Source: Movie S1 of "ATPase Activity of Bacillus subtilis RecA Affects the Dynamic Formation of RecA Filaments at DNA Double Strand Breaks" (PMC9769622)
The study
The authors compare normal RecA, a protein that binds DNA and hydrolyses ATP and is central to repair by homologous recombination, with two versions mutated in the ATP-binding motif (K70A and K70R). They use biochemistry, survival tests and imaging of live cells with a break in the chromosome.

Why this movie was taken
It is the unmutated case, to be set beside matching movies of the two mutants. Live, rod-shaped cells on an agarose pad carry wild-type RecA fused to sfGFP (green, false colour; brightness shows where RecA is). According to the text, xylose was added for 30 min before imaging to switch on the HO endonuclease, which cuts the chromosome at one engineered site near the replication origin; the caption mentions only growth in xylose. Each frame is a structured illumination (SIM) reconstruction, with a z-stack projected into one image. Single panel; the printed clock runs from 0 to 180 s over 10 frames, 20 s apart. Scale bar 2 µm.

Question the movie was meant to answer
How is RecA arranged inside the cells, and does that arrangement change, or not, over about three minutes?

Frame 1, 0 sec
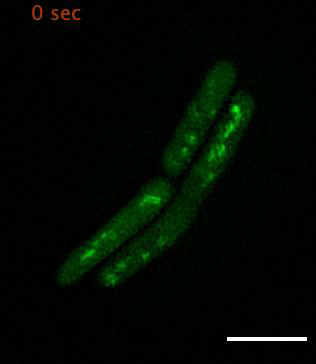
RecA is held in two pools in these living *B. subtilis* cells: a diffuse one filling the cytoplasm and a smaller one concentrated in discrete assemblies. In other work, a double-strand break is resected to single-stranded DNA, on which ATP-bound RecA polymerises into a filament that searches for an intact homologous copy and starts strand exchange; ATP hydrolysis is linked to filament turnover. Here HO endonuclease should have cut near the origin after xylose induction, although RecA-sfGFP shows neither the cut nor the DNA directly. The movie asks whether wild-type assemblies hold their shape or remodel within minutes, as the reference for the ATP-site mutants.

The cells already differ at time zero. One short cell has mainly two compact foci toward one end. The short cell end to end with it carries a bar about 0.4 µm long near the facing pole, and further patches toward its other end. The long cell, possibly two undivided sisters, has a broken, thread-like array nearly 2 µm long in one half, foci in the other and little assembled RecA between. These threads are probably RecA filaments or bundles, extending well beyond a point-like break site. The bar's doubled line could be a SIM reconstruction effect, and one frame cannot show growth or turnover.

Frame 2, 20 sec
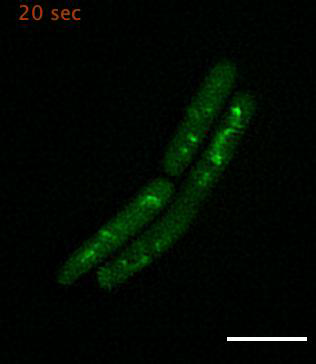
RecA assemblies remodel within 20 s while the cells themselves stay in place, so the change lies inside the cytoplasm. Near the facing pole, the lower short cell's straight bar has become a bowed arc at nearly the same site, as if a flexible filament or bundle had bent or partly rebuilt. In the long cell, the extended array stays in the same half, but its RecA is redistributed into a more continuous stretch ending in a bright spot. In its other half, a short curved thread appears where there had been separate foci. The assembly at the pole there also fades, but fine stripes cross that pole, so its loss is less certain.

By contrast, the upper short cell's two foci hold their positions, so compact assemblies can be steadier than threads. Bending, sliding on moving DNA and subunit exchange with the diffuse pool could all contribute; total fluorescence cannot separate them. The stripes at the pole, and similar ones beside the long array, are probably a SIM effect, perhaps from motion during acquisition, so they should not be counted as filaments.

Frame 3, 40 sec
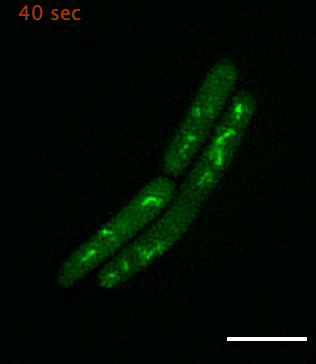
RecA keeps rearranging, but different assemblies now change at different rates. In the lower short cell, the arc near the facing pole keeps its site and bowed shape, so its bend lasts at least 20 s and isn't a momentary flicker. In the long cell, the main array resolves into a kinked thread about 1 µm long, now set apart from the assembly near the pole. The bright spot that ended it has spread into the thread, probably by bending or by RecA redistributing along the same DNA.

In the long cell's other half, the short curved thread gives way to a compact, irregular cluster, and RecA is again concentrated at the pole where it had faded. That return suggests local reassembly or movement rather than steady loss, though varying SIM contrast could contribute. The upper short cell weakens my earlier view that compact foci are steadier: its lower focus becomes dimmer and more drawn out, while a faint patch nearer midcell sharpens into a focus.

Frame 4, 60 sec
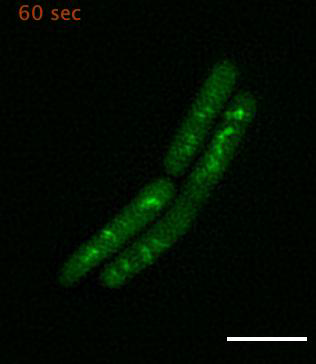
RecA assemblies keep their places while changing internally, so over a minute the larger ones look like persistent structures being reshaped rather than dissolving and forming elsewhere. In the long cell, the thread keeps its kinked course, but its midcell-facing end spreads into a broader, softer patch. The assembly near the adjacent pole, elongated along the cell at 40 s, now extends across it, which dimming alone would not produce. It may have swung with the DNA or exchanged subunits. In the lower short cell, the arc near the facing pole contracts into a thicker, flatter bar at the same site, perhaps by partial straightening or by tilting in depth, which the projection hides.

Smaller assemblies are less distinct: the upper short cell's foci blur into mottled patches, and the long cell's other pole loses its bright RecA again. Because contrast falls in all the cells, bleaching or noisier SIM reconstruction may contribute, so this isn't clear evidence of disassembly.

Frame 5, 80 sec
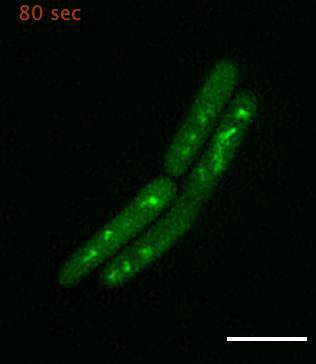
RecA in the larger assemblies is redistributing along structures that stay in place. In the lower short cell, the bar near the facing pole becomes a bright focus with a faint tail, its signal now concentrated at the pole-facing end. The bar may have shortened, folded or tilted in depth, or subunits may have been lost from one end and gained at the other. The long cell's thread is still kinked and about 1 µm long, but its pole-facing arm is thicker and brighter. Its midcell-facing end tightens again, leaving a small separate patch beyond it, while the polar assembly that lay crosswise compacts into a spot.

RecA foci sharpen again in the upper short cell and at the long cell's other pole, close to where they had blurred. Reduced SIM contrast could explain some of the 60 s fading, so the polar signal's repeated fading and return is weaker evidence for reassembly than I suggested at 40 s. However, contrast across all the cells has not recovered, so local exchange of RecA or movement in depth remains possible too.

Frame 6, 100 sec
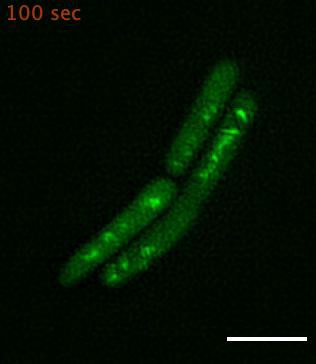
RecA in the long cell now forms a longer, more connected array. The thread's midcell-facing part has shifted sideways and reaches the small patch that lay apart from it at 80 s, so the beaded array runs about 1.5 µm, with its kink largely straightened. The patch hardly moves, so the thread probably swung or extended to meet it, or RecA filled in DNA between them. Two parts of one filament coming into the same plane would look similar. RecA reaches no closer to midcell than before: patches have lain at this distance, about 2.4 µm from the pole, since the start. The change is therefore a linking of assemblies within one region rather than an advance into a new one.

At the thread's other end, a straight crosswise bar appears and the nearby polar spot lengthens. Both are flanked by dark stripes, probably from motion during SIM acquisition, so their sharp shapes aren't reliable filament outlines. The lower short cell's focus loses its tail and broadens but stays in place, so the compact form lasts at least 20 s. In the upper short cell the two foci toward the facing pole blur, but the one near midcell persists.

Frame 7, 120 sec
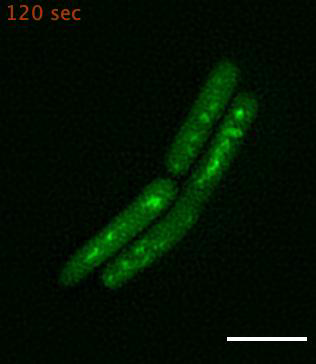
RecA keeps its long array in the long cell but redistributes within it. The densest RecA now lies in a thick stretch partway along the thread, nearer midcell than the bright pole-facing arm at 100 s, which has lost RecA as that stretch gained it. The midcell-facing end thins to a dim tail. The tail sits at most slightly closer to midcell, so the array has held its length without clearly growing further. Bunching of a bundle, or subunit exchange along the same DNA, could produce this.

The crosswise assembly persists as a thicker, slightly bent bar about 0.5 µm long without the dark stripes, so it is probably a real RecA structure whose outline alone was distorted at 100 s. The polar spot beyond it compacts again. The lower short cell's focus holds its site, now for 40 s. Of its two assemblies toward the other end, one tightens into a focus, while the other remains the short streak it has been since the start, so RecA can also stay steady for two minutes. RecA in the long cell's other half becomes weaker and more scattered, a fluctuation seen before.

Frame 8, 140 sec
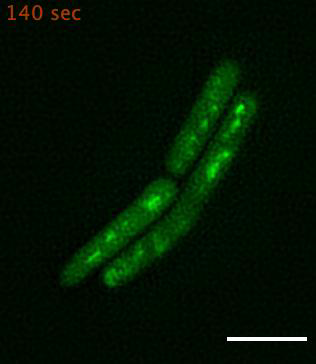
RecA in the long cell separates into two assemblies with a clear gap between them, ending the linked array seen at 100–120 s. The thread is now a denser piece about 0.9 µm long. Almost all the shortening is on its pole-facing side: the former pole-facing arm has largely emptied, while the thick stretch stays in place and fills out. The midcell tail dims, but the array's midcell edge hardly retreats. Bunching of a bundle, or RecA leaving the arm for sites on either side, could each do this, as could the arm tilting in depth.

The crosswise bar also gives way to a patch lying along the cell and closer to the polar spot, which itself lengthens. The bar therefore probably swung round and slid poleward, though local disassembly and reassembly would look similar in 20 s steps. RecA increases on both sides of the gap, which fits redistribution better than simple loss.

The lower short cell's RecA is steadier: its main focus becomes more irregular at the same site, and the focus and streak toward its other end persist. In the long cell's other half, scattered RecA gathers into a soft patch nearer midcell, at a site RecA also occupied at 40–60 s, so it isn't a new filament.

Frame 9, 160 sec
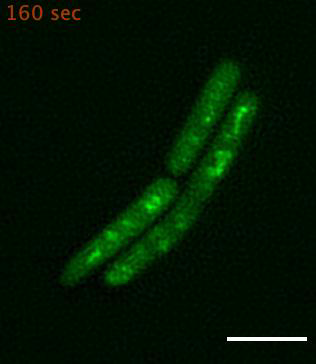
RecA near the long cell's pole now forms one thin, nearly straight rod about 0.7 µm long, where the polar spot and the neighbouring patch were distinct at 140 s. The pair already spanned about this length and were dimly linked, so RecA filling in between them is enough to explain the rod, though the two may also have joined end to end. They could also be one bent filament whose parts now lie in the same plane, in which case the earlier separation wasn't a true break.

The compacted thread stays short and the gap on its polar side stays empty, so the two assemblies have been apart for at least 20 s. The thread's RecA now follows a zigzag with side arms at both ends. A bundle folding back on itself or splaying fits this better than simple loss from the ends, though subunit exchange remains possible.

The lower short cell's main focus opens into two short, linked strands at the same site; nearby fine stripes make that substructure uncertain. Its other assemblies persist with softer outlines. The upper short cell keeps one sharp focus near midcell. In the long cell's other half RecA stays in weak patches, but one now sharpens nearer midcell, in cytoplasm that has held little assembled RecA until now.

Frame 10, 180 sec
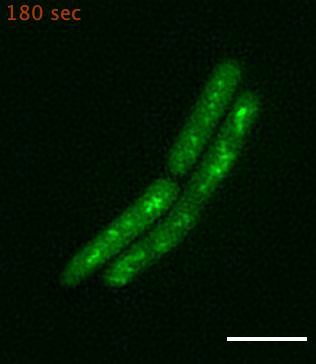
RecA in the long cell's compact thread loosens again, but the array does not rejoin the polar assembly. The zigzag becomes a beaded array about 1.2 µm long whose faint tail extends slightly nearer midcell than before, while its bright core dims. RecA moving out of the core, or a folded bundle opening, fits this better than new growth from one end, though a depth change could contribute. The gap on its polar side remains empty, so that separation has now lasted 40 s and hasn't reversed. Near the pole, the thin rod shortens and thickens into a bright wedge, probably by folding or tilting.

The lower short cell's main assembly becomes a lobed cluster at the same site, and its next focus sharpens in place. The upper short cell's sharp focus fades, while one reappears where a focus lay at the start, so its flicker recurs at preferred sites. In the long cell's other half, the patch nearer midcell persists.

Over three minutes, wild-type RecA's larger assemblies therefore persist in roughly the same regions but repeatedly link, separate, compact and bend within 20 s steps. That is compatible with ATP-linked turnover and with filaments moving on DNA; this movie cannot tell them apart or show whether ATP hydrolysis is needed.

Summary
In other work, ATP-bound RecA polymerises on resected single-stranded DNA, searches for a homologous copy and starts strand exchange, while ATP hydrolysis lets subunits leave and be redistributed (PMC8865920). Here RecA-sfGFP forms a diffuse cytoplasmic pool plus foci, bars and threads, probably filaments or bundles. The long cell starts with a broken array nearly 2 µm long in one half; by 40 s, part of it is a kinked thread of about 1 µm. The thread links with neighbouring RecA into an array of about 1.5 µm at 100 s. By 140 s its pole-facing arm empties, leaving a denser piece of about 0.9 µm, which loosens to about 1.2 µm by 180 s without refilling the gap. In the lower short cell, the bar near the facing pole becomes an arc by 20–40 s, a compact focus by 80–100 s and a lobed cluster by 180 s, all at nearly one site. The upper short cell has only weaker foci that flicker at a few recurring sites. The cells drift by only about 0.1 µm, so RecA is remodelling inside them. Bending, movement with DNA and subunit exchange remain possible causes.

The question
Wild-type RecA is arranged as a diffuse pool plus threads, bars and foci that differ between cells, and this arrangement changes over three minutes. The larger assemblies stay in roughly the same regions while their shape and length change, often within 20 s. The clearest evidence is the lower short cell's bar (0 s), arc (40 s) and focus (100 s), and the long cell's array at 40, 100, 140 and 180 s. Similar speeds are known elsewhere: GFP-RecA threads in competent *B. subtilis* change shape every minute (PMC2727465), and *E. coli* RecA filaments change over tens of seconds (PMC8443446). The movie answers the descriptive question clearly for the large assemblies, but only partly for weak foci, because contrast falls and projection hides depth. It does not show why they change, whether they sit at the cut, or whether ATP hydrolysis is required. In the matching K70A and K70R movies RecA also changes shape between 20 s frames, so remodelling alone is not evidence of hydrolysis; with one field each, differences in rate cannot be judged.

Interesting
First, the lower short cell's main assembly stays within about 0.1 µm of one site through every change of shape, while a short streak toward its other end barely changes at all. Each may be tethered to a break end or other chromosomal locus; I am confident of the positions, unsure of the tether. Labelling DNA beside the cut, with an uncut control, would test this.

Second, the two short cells, possibly sisters, differ strongly in assembled RecA throughout. They may differ in cutting, repair stage or available homologous copies. The difference is clear, its cause a guess. Tracking lineages with break and origin markers would help.

Third, the gap that opens in the long cell's array at 140 s lasts to the end, while RecA rises on both sides of it as it opens. One filament may have broken, or bundles may have been pulled apart by moving DNA. In the other half, a weak patch also appears nearer midcell at 160–180 s. I am confident of the gap, less of the patch, because contrast changes too. Longer imaging with nucleoid and membrane labels, plus fixed-cell controls, would test both.

